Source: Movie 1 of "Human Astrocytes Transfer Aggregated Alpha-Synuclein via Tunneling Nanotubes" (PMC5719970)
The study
The authors expose cultured astrocytes derived from human embryonic stem cells to aggregated (oligomeric) α-synuclein, a protein linked to Parkinson's disease, and study how the cells handle it and what it does to them.

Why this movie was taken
It follows the labelled protein in living cells over time. Astrocytes, seeded sparsely, were given 0.5 µM α-synuclein oligomers labelled with the dye Cy3 for 24 h, then washed thoroughly and recorded in medium without oligomers. Red is Cy3-labelled α-synuclein; the grey image is transmitted light and shows cell outlines. There is no separate marker for membrane, actin or nuclei. Single panel; the first and last frames look different, and whether they are the same field is not stated. The yellow arrowhead was added by the authors to point to α-synuclein-Cy3. Time-lapse images in the study were taken every 5 or 10 min, for up to 72 h after the wash; the interval for this movie is not stated and no clock is readable. A small scale bar is at lower left, but its value is not legible.

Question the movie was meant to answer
What happens to the labelled α-synuclein in these astrocytes over time, where does it go, and how do the cells and their edges behave meanwhile?

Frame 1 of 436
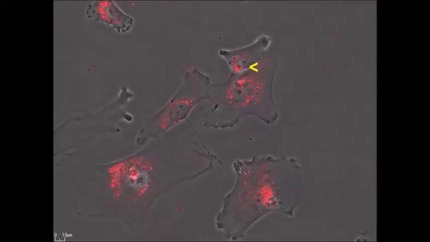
These human astrocytes have already taken up α-synuclein oligomers, and the experiment now asks whether they break the protein down, store it or pass it on. Astrocytes clear material from around neurons. They engulf it by endocytosis, and motors carry the vesicles along microtubules toward the cell centre, where lysosomes normally digest the cargo. Because the oligomers have been washed away, Cy3 seen moving later should come mostly from this stored load. Cy3 reports the dye, however, so it cannot show whether the protein is still intact.

At this point the cells hold α-synuclein-Cy3 as many separate puncta around the nucleus, while the nuclei and most of the thin outer cytoplasm stay nearly empty. That pattern fits late endosomes and lysosomes, where α-synuclein oligomers were found in cultured mouse astrocytes (PMC5725978), though no marker confirms it here. One large cell also has two bigger rounded bodies at its nucleus: a compact one filled with Cy3, probably an enlarged vesicle, and beside it a larger, phase-bright, ringed one with little Cy3.

The astrocytes are flat and well spread, and several have thickened, scalloped margins that suggest ruffling or retracting edges. The arrowhead marks cargo in a small cell lying against a loaded neighbour, a contact where transfer could occur. A fine process also runs from the spindle-shaped cell to the large cell's margin. It could be a tunnelling nanotube or a retraction fibre, and it carries no obvious Cy3 now.

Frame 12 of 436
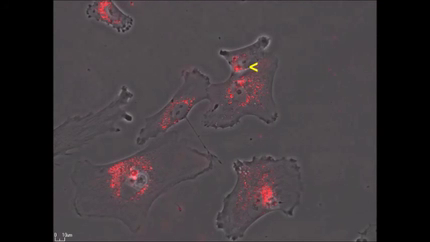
The astrocytes show no visible change over this interval: every cell keeps its α-synuclein-Cy3 in the same puncta around the nucleus, and no cargo crosses the contact at the arrowhead. The scalloped margins and the fine process also hold their exact shape. The wide, thin skirt of the large cell is easier to make out, but this reflects image sharpening, not spreading.

Such complete stillness is unlikely to be the cells' own behaviour. In living cells, endosomes and lysosomes usually shift within minutes, and ruffling edges remodel just as fast, so these frames probably repeat a single time point. They therefore cannot show that the vesicles are immobile or that the protein is being retained.

The fine process appears to continue slightly beyond the large cell's margin, so it may simply cross that edge rather than join the two cells.

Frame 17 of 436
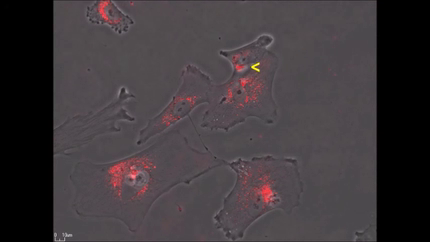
The astrocytes are now visibly remodelling their edges while keeping most of their α-synuclein-Cy3 around the nucleus. The large cell extends a tapered tip across the gap until it appears to touch its neighbour, while the fold on its upper margin shifts back. Actin assembly probably drives this protrusion. The spindle cell pushes its ruffled end slightly outward and narrows its opposite end, and in the cell below the arrowhead a dark, Cy3-free body, perhaps a collapsed ruffle, moves toward the nucleus.

The spindle cell's fine process now bends and reaches the same contact point. This supports the idea that it passed beyond the large cell's edge; the bend suggests that it is being pulled or has lost tension. It still carries no obvious Cy3, so contact has formed without visible transfer.

Puncta rearrange locally, while the large cell's Cy3-filled body and the phase-bright body beside it both keep their place. At the arrowhead, cargo gathers more compactly but stays in the small cell.

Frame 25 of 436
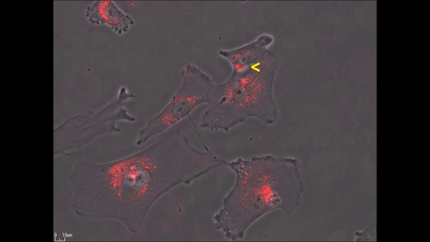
The astrocytes show no visible change: the large cell's tip still touches its neighbour, the bent fine process runs to the same point, and the α-synuclein-Cy3 stays in the same puncta around each nucleus, including at the arrowhead. Even small vesicles and ruffled margins match, so this is probably one recorded time point held over several video frames, as in the earlier still stretch. It says nothing about how stable the contact is or whether the protein is being retained.

If so, the remodelling in the last note was probably a single jump between recordings. If the interval was the study's usual 5 or 10 min, that speed would suit actin-driven edge movement, but intermediate steps would be missed.

The fine process has small dark swellings along its length, which could be membrane or cytoplasm gathered in a thin tether. They show no obvious Cy3, so they are not evidence of α-synuclein transfer.

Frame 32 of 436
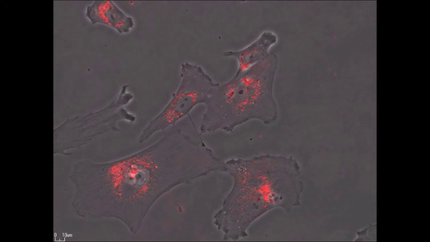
The small astrocyte is pulling its body toward its ruffled end and taking its α-synuclein-Cy3 with it. Its opposite corner thins to a narrow, retraction-like process, while the cargo stays packed at its lower corner, behind a bright phase edge against the neighbour. The cargo thus travels with its own cell, with no visible transfer. Actomyosin contraction at the rear probably drives the shift.

In that neighbour, the dark body has moved in from beside the Cy3 vesicles, and dark spots now lie among them. If these are the same material, it may be an engulfed ruffle or debris moving inward toward lysosomes, but overlap cannot show fusion. The cell at the field's upper edge smooths its beaded margin and gathers some Cy3 at its other end.

The large cell's tip broadens where it meets its neighbour, so that contact survives the change. The fine process shifts, and its main swelling moves toward the spindle cell, still without obvious Cy3.

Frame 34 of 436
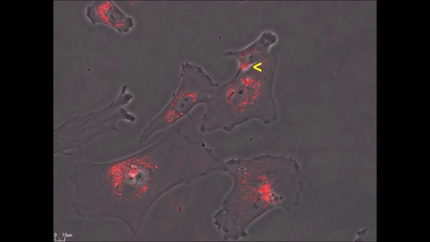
The astrocytes show no visible change: each keeps its α-synuclein-Cy3 in the same puncta, and the cell edges, fine process and contact between the large cell and its neighbour all match. This is probably the same recorded time point held again, so it says nothing about whether the protein is being retained.

The authors' arrowhead returns, now at the cargo packed into the small cell's lower corner, which suggests they are following this cluster through the cell's shift. The cluster still lies on the small cell's side of the bright phase edge, and a narrow, nearly Cy3-free strip separates it from the neighbour's own puncta. Those puncta are densest on the side of the nucleus facing the small cell. That could reflect an organelle-rich region near the microtubule-organising centre, or earlier transfer, but with both cells already loaded and sharing one dye, position alone cannot tell whose cargo it was.

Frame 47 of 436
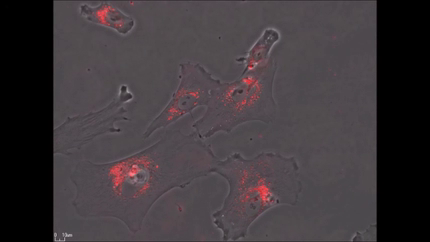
The small astrocyte is polarising and pulling away along its long axis, still carrying its α-synuclein-Cy3. Its side process shortens to a dark, crumpled stub, its ruffled end pushes outward, and its rear thins to a tail over the neighbour. Rear actomyosin contraction probably drives this. Its cargo condenses into a compact clump that moves with the cell, and a narrow gap still separates it from the neighbour's puncta, so there is no visible transfer.

That neighbour draws in its outer lower corner and extends the opposite one to the fine process, near the large cell. The process's main swelling again lies closer to the spindle cell, without obvious Cy3, so the tether may be shortening or carrying material along it. The large cell's contact with its lower neighbour persists as the latter's edge reshapes.

In the neighbour above, the dark body now lies against or over the nucleus, largely clear of puncta, which weakens my suggestion that it was heading for lysosomes.

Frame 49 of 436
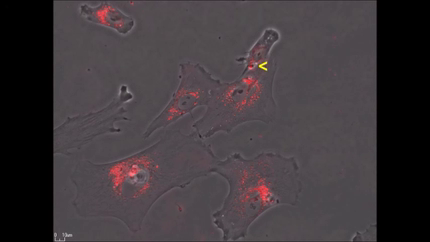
The astrocytes show no visible change: the small cell's tail, the edges of its neighbours and every α-synuclein-Cy3 cluster match the previous view, so this is probably one recorded time point held again. It cannot tell us whether the cargo is stable or being degraded.

The authors' arrowhead marks the small cell's clump just as the body narrows into the tail lying over the neighbour. The clump has a dark part edged by Cy3, with phase-bright spots beside it. It may be several lysosomes or endosomes packed together, or one enlarged vesicle with dye at its rim, and without a membrane marker these cannot be separated. Cargo left in a retracting tail could in principle be shed or taken up by the cell beneath, but here the clump is still separate from the neighbour's puncta.

The fine process's dark swelling sits right beside that neighbour's extended corner, so it could belong to either cell, which weakens my idea that it is material carried along the process.

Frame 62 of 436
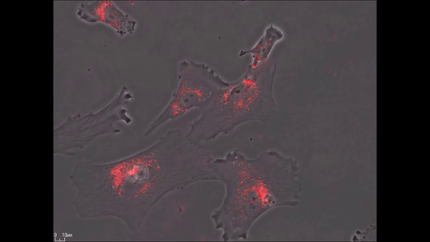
The small astrocyte keeps moving away from its neighbour, but part of its α-synuclein-Cy3 now lags at the rear. The cell's nucleus shifts outward while the rearmost cargo stays almost in place, so the compact clump becomes a streak reaching into the shortening tail. This qualifies my earlier note that the cargo travels with the cell. The lagging vesicles could be stretched along the tail or held by the attachment there. A gap still separates them from the neighbour's puncta, so transfer is not shown. The cell's side stub has also re-extended, with a dark end.

The fine process is no longer visible. The neighbour's lower corner now spreads over its former path, so it could have broken, retracted or been covered; either way, I saw no obvious Cy3 pass along it.

The large cell's lower neighbour pushes a ruffled corner across their contact, and the upper cell's ends turn beaded again. Their Cy3 remains around the nucleus, suggesting that edge remodelling, probably actin-driven, leaves most of this store in place.

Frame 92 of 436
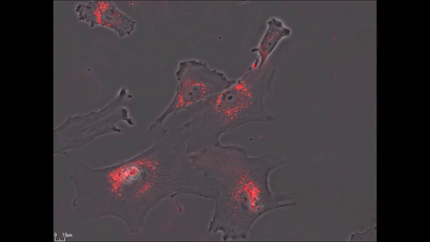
The small astrocyte is leaving part of its α-synuclein-Cy3 behind as it advances. Its nucleus and remaining puncta move farther from the neighbour, but the rearmost clump stays in place, shifting by less than its own width, in a thin side branch of the tail that is now nearly cut off from the body. Adhesion probably holds this branch while the cell pulls forward. The neighbour's nucleus, with its single dark nucleolus, and its puncta shift the other way, so the gap widens, and uptake has not been shown. The separate dark material that had moved inward now lies at the nuclear edge beside puncta.

The large cell's lower neighbour polarises, pushing a broad lamella over or under the large cell while its far side retracts, leaving thin tails. Fine puncta and faint diffuse Cy3 enter the lamella, so edge remodelling can carry some cargo outward; the two cells' overlap prevents judging whether any crosses.

In the large cell, the phase-bright ringed body slides off the nucleus into the dense Cy3 store. Cy3 now appears inside its rings, but the two may simply overlap, so it need not contain the protein.

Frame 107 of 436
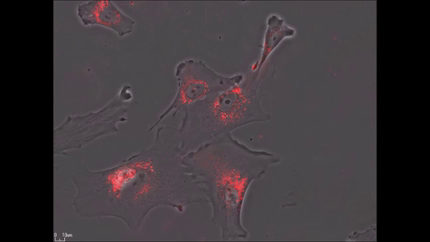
The small astrocyte keeps stretching away from its stored α-synuclein-Cy3: its body narrows and moves outward, its dark side stub retracts and its tail thins, while the rear clump stays in place. The clump is now a compact body beside the tail with little visible connection to it. It may be pinching off, but a thin link could remain, and no other cell has visibly taken it up. The spindle cell, however, now drives a dark, ruffled tip along the neighbour's edge toward the clump, and only a short gap is left.

The large cell's lower neighbour turns further. Its rear tails retract, apparently leaving a fragment on the substrate, and its lamella closes most of the gap to the cell above. Its nucleus follows and puncta crowd ahead of it, perhaps because the microtubule-organising centre repositions the lysosomes.

The large cell extends its lower margin onto a Cy3-positive particle that already lay outside it. It may be sampling shed or leftover material; this is contact, not proven uptake. Its phase-bright body moves deeper into the Cy3 store, which masks its rings, and a compact Cy3-filled body lies between it and the nucleus.

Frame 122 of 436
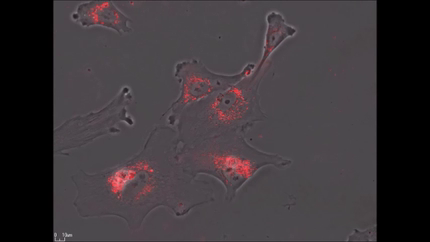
The spindle cell, a third astrocyte beside the neighbour, now reaches the α-synuclein-Cy3 clump that the small cell left behind. It pushes its ruffled tip out along the neighbour's edge, and the clump, which had held its position since the donor began to leave it, shifts back by more than its own width to lie against or within that tip, clear of the small cell's tail. The small cell moves little, so the clump was probably pulled toward the tip by actin-driven ruffling. This is the strongest evidence so far for cargo passing between cells, although overlap cannot prove that it has been internalised.

The large cell's margin has spread past the Cy3-positive particle, which now lies within its footprint. The cell may have engulfed it or simply covered it.

The large cell's lower neighbour keeps turning: it pulls in its long rear, leaving no obvious Cy3 there. Its nucleus follows, with puncta packed around the leading side, so most of its store travels with the body. Shedding cargo is thus not inevitable when an astrocyte retracts; it probably depends on vesicles lying in the tail.

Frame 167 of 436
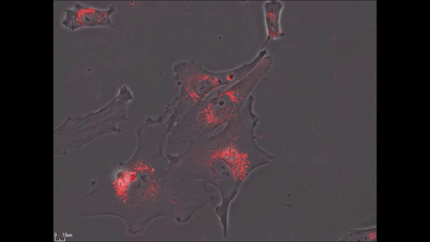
The third astrocyte is probably internalising the α-synuclein-Cy3 clump left by the small cell. The clump moves back from the tip to just outside the puncta around its nucleus, while the tip pushes the other way along the neighbour's edge. These opposite movements strengthen the case for transfer. Engulfment followed by inward vesicle transport would explain them, but cargo held on the cell surface could also ride rearward actin flow. The clump stays compact, with no visible merging into the cell's own store.

The small cell contracts its rear and moves farther away, until only a thin strand still reaches the third cell's tip. It keeps its remaining puncta, so it has passed on only part of its load.

The large cell's Cy3 particle shifts toward the nucleus and then stops, favouring uptake or surface transport over simple covering. The phase-bright body emerges on the outer side of the cell's Cy3 store, while the compact Cy3-filled body stays by the nucleus, so these are two separate structures. Its lower neighbour spreads a broad lamella upward and draws out a new thin tail, but most of its puncta stay around the nucleus.

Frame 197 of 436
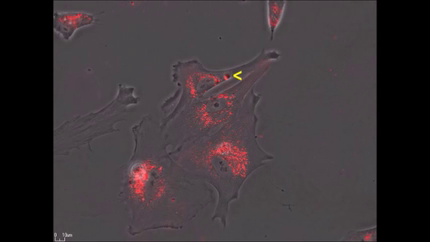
The third astrocyte now holds the α-synuclein-Cy3 clump with no visible link to its donor, which strengthens the case for transfer. The small cell draws up its rear to a short, free tail, and the strand to the third cell's tip is gone, but the clump stays behind. As the third cell's tip pushes farther out, the clump edges toward its nuclear puncta, almost touching them. It keeps its dark, Cy3-edged form, so an engulfed fragment in one large vesicle is plausible, but neither lysosomal fusion nor breakdown is shown.

The large cell abruptly withdraws its outer side, probably by losing adhesions and contracting actomyosin. Its nucleus, packed Cy3 and phase-bright body shift inward together, suggesting that the bright body is part of that cell. The small Cy3 particle barely moves as the nucleus approaches, so it may be stuck to the substrate, weakening my uptake reading.

The neighbour withdraws its lower lamella while a ruffled flap spreads along its outer side, and its puncta remain around the nucleus.

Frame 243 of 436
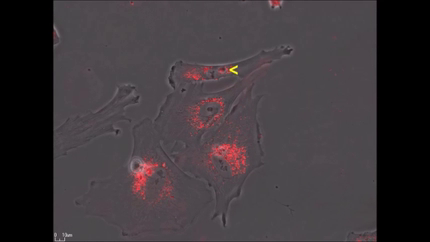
The third astrocyte now carries the α-synuclein-Cy3 clump up to its own nucleus. As its body narrows and its tip pushes farther along the neighbour's edge, the gap to its puncta closes. The clump then sits on the tip-facing side of the nucleus as a Cy3-edged body with a dark centre, while most of the cell's own puncta lie on the opposite side. This makes engulfment and inward transport more likely, although cargo above or below the cell could look similar. Its distinct outline argues against complete mixing or breakdown.

The donor's separation was not final: its tail briefly rejoined the third cell's upper margin near the tip, then the donor moved almost out of view. That bridge carried no obvious Cy3, and the clump had already changed hands.

The large cell spreads a broad, nearly Cy3-free lamella outward again, so its withdrawal was reversible. Its phase-bright body looks dark and mostly Cy3-poor inside and lies beside the main store, so a fluid-filled vacuole is possible. The small particle hardly moves, but the cell's own puncta have come up to it, so it now lies at their outer rim.

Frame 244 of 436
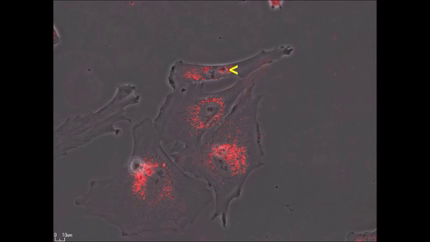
The astrocytes show no visible change over this single frame: cell margins, nuclei and every α-synuclein-Cy3 cluster match, so this is probably the same recorded time point held again. It says nothing about whether the transferred cargo is stable or being digested.

In the third astrocyte, the arrowheaded clump has reached the nuclear region, but not the main cluster of puncta across the nucleus. That position fits inward transport of an engulfed body that has not yet fused with most lysosomes, although some small puncta lie close to it.

In the large cell, a compact Cy3 spot stands slightly apart from the main store on one side of the nucleus, and it has long belonged to that store. The former outside particle is a different, fainter spot at the opposite rim of the puncta, so nothing yet shows it joining the store.

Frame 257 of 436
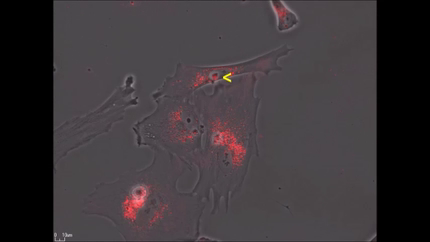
The astrocytes have rearranged far more in this step than in any before it, so recordings were probably left out here. The neighbour's nucleus moves about nine times its usual distance while marks on the dish stay still. In the third astrocyte the nucleus now lies toward the forked tip, and the arrowheaded α-synuclein-Cy3 clump lies on the opposite side, beside the cell's main puncta. It has a bright halo, as expected of a thick, rounded body, perhaps a large phagosome. If it is the same clump, it has travelled with the cell, which favours internalisation without full fusion or digestion.

A loaded cell, probably the donor, re-enters at the field's upper edge with its own puncta.

The neighbour extends a ruffled edge toward an astrocyte at the field's border whose visible part holds no Cy3 puncta. Its ring of puncta becomes a dimmer, one-sided crescent, with roughly half the earlier Cy3 signal. Clearance during the gap, flattening or focus could explain this; the large cell's signal barely changes, so uniform bleaching is unlikely. The lower neighbour retracts its tail into several short projections, and a Cy3-associated, phase-bright body appears beside its nucleus.

In the large cell, the phase-bright body moves with the nucleus, with Cy3 overlapping part of it.

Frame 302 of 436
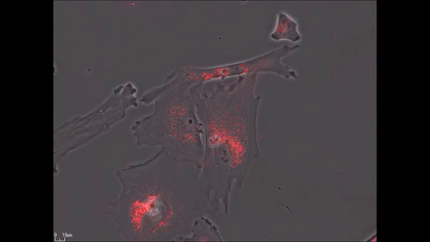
The third astrocyte stretches into a narrower band and keeps the α-synuclein-Cy3 clump with it. The clump shifts along the cell axis with the nucleus and stays next to it as a pale-haloed, Cy3-associated body, which further favours an internal compartment. Thinning probably squeezes the cell's own puncta into line on both sides of the nucleus. The clump remains distinct, so fusion or breakdown is still not shown.

The donor now comes fully into view as a compact, contracted cell near the forked tip. It keeps its puncta, with no new transfer visible.

The large cell spreads a thin lamella upward, closing the gap to the neighbour and its partner. Its Cy3 stays around the nucleus, so contact grows without obvious transfer. Its phase-bright body moves across the nuclear region and becomes a tighter set of rings around a small Cy3-edged core; a vacuole shrinking or tilting could explain this, as could focus.

A slit between those two upper cells widens, then narrows again, so their junction is dynamic.

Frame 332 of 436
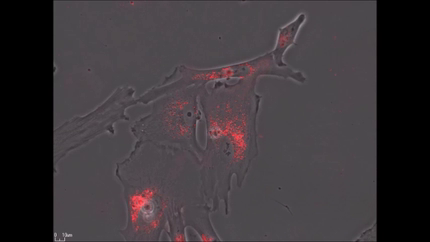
The donor astrocyte is contacting its recipient again without visibly passing on more α-synuclein-Cy3. It first touches the third cell's forked tip, then stretches into a narrow body with a foot on that tip, probably through adhesion and actomyosin tension. Its puncta stay in the body and the foot is nearly Cy3-free, so contact alone does not deliver cargo.

The clump remains beside the third cell's nucleus, but at the end its outline blurs and Cy3 fills more of it. Fusion with nearby vesicles is possible, as is tilt or focus. Just across the border, the cell below curls dark ruffles against the third cell, close to the clump.

The Cy3-free astrocyte at the field's border joins its ruffled end to the process at the third cell's opposite end, while the slit between the two cells below opens into a lens-shaped gap, probably under tension. The neighbour's single dark nucleolus stays within its nucleus, and separate dark granules line its side of the slit.

A loaded cell pushes in beside the large cell, whose Cy3 crowds to one side of its ringed body; no transfer is visible between them.

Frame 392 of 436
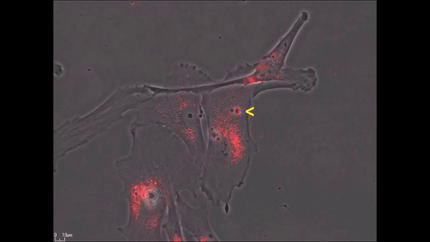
The α-synuclein-Cy3 clump appears to change hands again, from the third astrocyte into the cell below it, the large cell's former lower neighbour. That cell's dark ruffles lie against the third cell's margin. The clump drops to this border, where a large, bright-rimmed dark body forms directly against it. By the next recording it lies well inside the other cell, and one step later it has moved about a nuclear length farther toward that cell's puncta. The border itself hardly moves as the clump crosses, so it was not simply uncovered by a retreating edge. The third cell's nucleus and remaining puncta shift toward its tip. This favours a bite-like engulfment followed by transport, though shedding onto the cell below remains possible. Human astrocytes from another study passed labelled tau aggregates through direct membrane contact (PMC10276914).

The clump is compact and as bright as before, with a smaller dark companion, which weakens my fusion suggestion. Repeated transfer of distinct cargo would suggest incomplete digestion, though Cy3 cannot prove intact protein.

The third cell draws its long process into a dark cord still attached to the Cy3-free border cell, probably under tension. Ruffled edges extend past the cord, probably from cells beneath. The donor spreads onto the third cell, and their puncta lie too close to assign. The slit narrows.

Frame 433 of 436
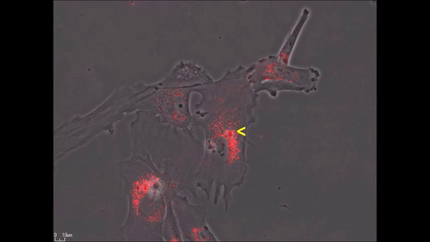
The second recipient astrocyte draws the α-synuclein-Cy3 clump inward until it joins the dense puncta beside its nucleus, as expected if microtubule motors carry an engulfed body toward lysosomes. The clump advances in shorter steps as it nears the store. The third cell meanwhile withdraws toward its tip, its cord reduced to a thin strand, leaving the clump behind. This strengthens the case for a second transfer. The clump is still a round, pale-haloed spot among the puncta, but its dark companion is no longer distinct; fusion is possible, but crowding could hide an intact body, and the steady Cy3 signal around it gives no sign that the store is being cleared.

The third cell becomes compact with beaded, ruffled margins, probably after losing adhesion at its far end. Its puncta now gather around its own nucleus, while the donor's sit at the base of its narrow body, so the two stores can be assigned again.

The slit beside the recipient closes below into a short crescent as the cells spread together, and the recipient's lower edge splits into finger-like projections, probably held by adhesions as the edge retracts.

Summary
Astrocytes take up material by endocytosis and normally carry it to lysosomes near the nucleus. These cells had stored α-synuclein-Cy3 in perinuclear puncta by frame 1, and most of that store stayed there as actin-rich edges spread, ruffled and retracted. A substrate mark stays fixed from first frame to last, so this is one field. The movie holds 29 recorded images for 15 or 16 frames each. At the study's 5 or 10 min spacing that would be about 2.3 or 4.7 h, plus a probable gap between frames 242 and 257, where cells jump abnormally far.

The small donor cell polarised and moved away by frames 32–62. From frame 62 to 107 a Cy3 clump stayed in place in or beside its thinning tail. The third astrocyte (the spindle-shaped cell with the fine process in my early notes) reached the clump by frame 122, and the clump lay near its nucleus by frame 242. Between the images at frames 362 and 377 the clump apparently crossed into the astrocyte below, joining its perinuclear puncta by frame 433. Retraction, ruffling and inward transport probably drove both transfers. The donor kept puncta of its own, and its later contacts with the third cell passed no visible cargo.

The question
The movie answers partly. Most α-synuclein-Cy3 remains around nuclei, with strong signal at frame 433. One clump probably passes directly between astrocytes twice: from donor to third cell (frames 92–242), then to the cell below (frames 362–377). Meanwhile the cells migrate, ruffle, make and break contacts, and leave thin retracting tails; edges are mostly Cy3-poor.

Transmitted light cannot exclude overlap or surface attachment, and the clump's identity across the gap rests on the authors' arrowhead. The early fine process carried no obvious Cy3, so nanotube transfer is not shown. It is not excluded either: in the study's nanotube movies, Cy3 inside a moving swelling is plain only in the close-up. Cy3 cannot establish intact protein, lysosomal location or failed degradation.

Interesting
1. The transferred body often has a dark centre edged by Cy3, is about a third of a nucleus long, and stays recognisable across both transfers. It may be a shed cell fragment or large vesicle rather than naked protein. Migrasomes, vesicles left on retraction fibres and taken up by other cells, are one model (PMC7617726). I am moderately confident. Labelling donor and recipient membranes differently, with LAMP1, followed by confocal and correlative electron microscopy, would test this.

2. The large cell keeps a phase-bright, ringed body in every recorded image. It starts on the nucleus, passes through the Cy3 store to its outer side by frame 167, and returns over the nuclear region by frame 302. A compact Cy3-filled body near it is separate. The ringed body could be a swollen lysosome or fluid-filled vacuole; a loaded astrocyte in the companion movie has a larger, Cy3-rich one. I am confident that it persists but unsure of its identity. LAMP1, pH and fluid-phase dyes, with unloaded controls, would test whether α-synuclein causes it.

3. The neighbour's Cy3 falls by roughly 40–50% between the images at frames 242 and 257 and then stays nearly level, while the large cell's barely changes. Cells may differ in clearance during the apparent gap, but the neighbour also spreads then, so thinning or focus could explain it; confidence is low. Calibrated three-dimensional Cy3 measurements per cell, paired with α-synuclein antibody staining and lysosomal inhibition, would distinguish these.

